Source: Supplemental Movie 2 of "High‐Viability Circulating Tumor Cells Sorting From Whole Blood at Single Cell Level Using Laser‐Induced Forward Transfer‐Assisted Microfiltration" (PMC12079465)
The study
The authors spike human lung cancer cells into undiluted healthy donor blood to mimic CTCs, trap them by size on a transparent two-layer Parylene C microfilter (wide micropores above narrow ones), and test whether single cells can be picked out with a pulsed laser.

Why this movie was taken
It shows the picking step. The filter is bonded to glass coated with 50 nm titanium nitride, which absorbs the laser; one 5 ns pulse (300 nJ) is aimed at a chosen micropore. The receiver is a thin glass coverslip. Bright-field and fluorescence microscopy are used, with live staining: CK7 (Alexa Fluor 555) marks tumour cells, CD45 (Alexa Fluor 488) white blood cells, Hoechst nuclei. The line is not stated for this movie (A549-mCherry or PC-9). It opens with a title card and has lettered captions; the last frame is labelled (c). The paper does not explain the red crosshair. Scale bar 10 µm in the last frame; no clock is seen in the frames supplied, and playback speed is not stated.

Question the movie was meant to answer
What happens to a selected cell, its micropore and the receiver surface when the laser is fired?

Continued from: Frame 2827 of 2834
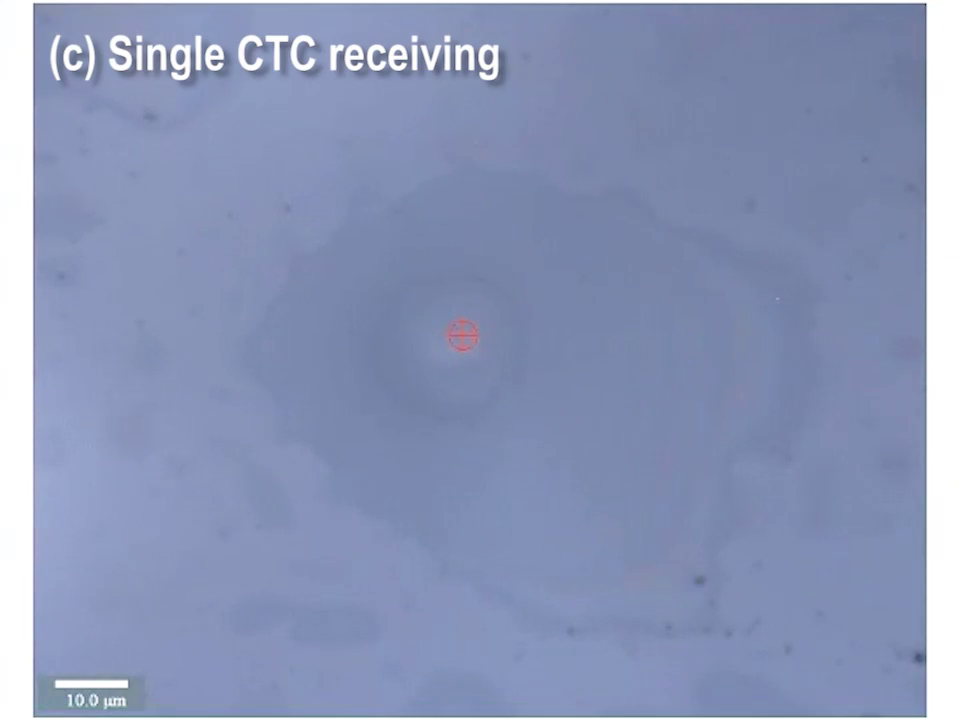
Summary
The filter holds tumour cells in wide wells above narrower openings, and markers then separate them from retained blood cells. Times are frame numbers, since no clock is shown. In the first channel (109–337) two large cells glowed weakly and diffusely and one small nucleated body had a bright rim. By 445–541 nuclei of several sizes, probably Hoechst-stained, occupied the wells, and a stage move of about 56 µm brought one of the two large cells under the crosshair. By 661 these same two cells carried CK7-type signal, about 55 µm apart; the smaller nuclei did not.

Between 961 and 1033 a speckled flash marked the laser pulse. Titanium nitride heating probably drove a bubble or jet that pushed the cell out, but the launch was too fast to see. By 1147 the targeted well had lost its nucleus, and by 1387 its keratin signal was gone too, while neighbouring nuclei and the other CK7-positive cell remained.

By 1435 the droplet-like patches on the receiver had shrunk. By 1639 a scatter of specks was seen in an area not viewed before the pulse. Between 1711 and 2017 a stage search found a compact CK7-type signal, at 2389 one nucleus coincided with it, and at 2539–2827 bright-field showed a rounded body within a broad patch whose inner lines crept toward the cell.

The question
The movie answers partly. The selected cell left its well, which stayed hexagonal and untorn. Its wall was dim at first and largely recovered, while a dark mark in its opening shrank but persisted and is probably altered titanium nitride (1033–1435). Nearby nuclei stayed, so the push was local. The receiver field seen before and after firing gained no cell and at most one or two specks. Elsewhere the receiver held a cell-sized body with CK7-type signal and a nucleus (2017–2389), surrounded by probable liquid (2539–2827). Keratin and DNA together favour intact transfer.

Flight and landing were not seen, and the cell was located only after stage moves, so its identity with the ejected cell is inferred. The scattered specks (1639) lie about 65–100 µm from the aim point and cannot be assigned to this pulse. The CD45 channel was never named; one rim-stained nucleated body may be its only positive. Membrane integrity and viability were not tested.

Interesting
1. The CK7-type outline grew from about 14 µm in the well to 16 by 21 µm on the receiver, roughly a quarter wider at the same threshold, while the bystander kept its size in its well. Release from confinement, flattening or swelling through a leaky membrane could explain this; so could defocus. Moderate confidence in the difference, low in the cause. Matched z-stacks before and after transfer, with a membrane-impermeant dye, would separate these.

2. A gap in keratin about 5 µm wide moved with the received cell and lies inside the nuclear outline. Hoechst there is nearly as bright as over the rest of the nucleus while keratin falls to about a third, so covering debris is unlikely. A keratin-excluding part of the nucleus, or a vacuole above or below it, would fit. Its presence is fairly certain, its nature is not. A membrane dye with confocal imaging before and after firing would show whether it is new and membrane-bound.

3. The received cell's surroundings were probably drying. Droplet-like patches shrank between 1033 and 1435, and from about 2600 the lines inside the 80 by 60 µm patch moved inward by about 4–5 µm while its edge stayed pinned. Liquid might cushion landing, yet evaporation could raise salt and stress the cell; another LIFT study used a sealed, humid chamber to prevent drying (PMC5237295). Moderate confidence in thinning, none in its effect on the cell. Time-lapse at controlled humidity with a fluid tracer, volume measurement and a viability dye would test this.

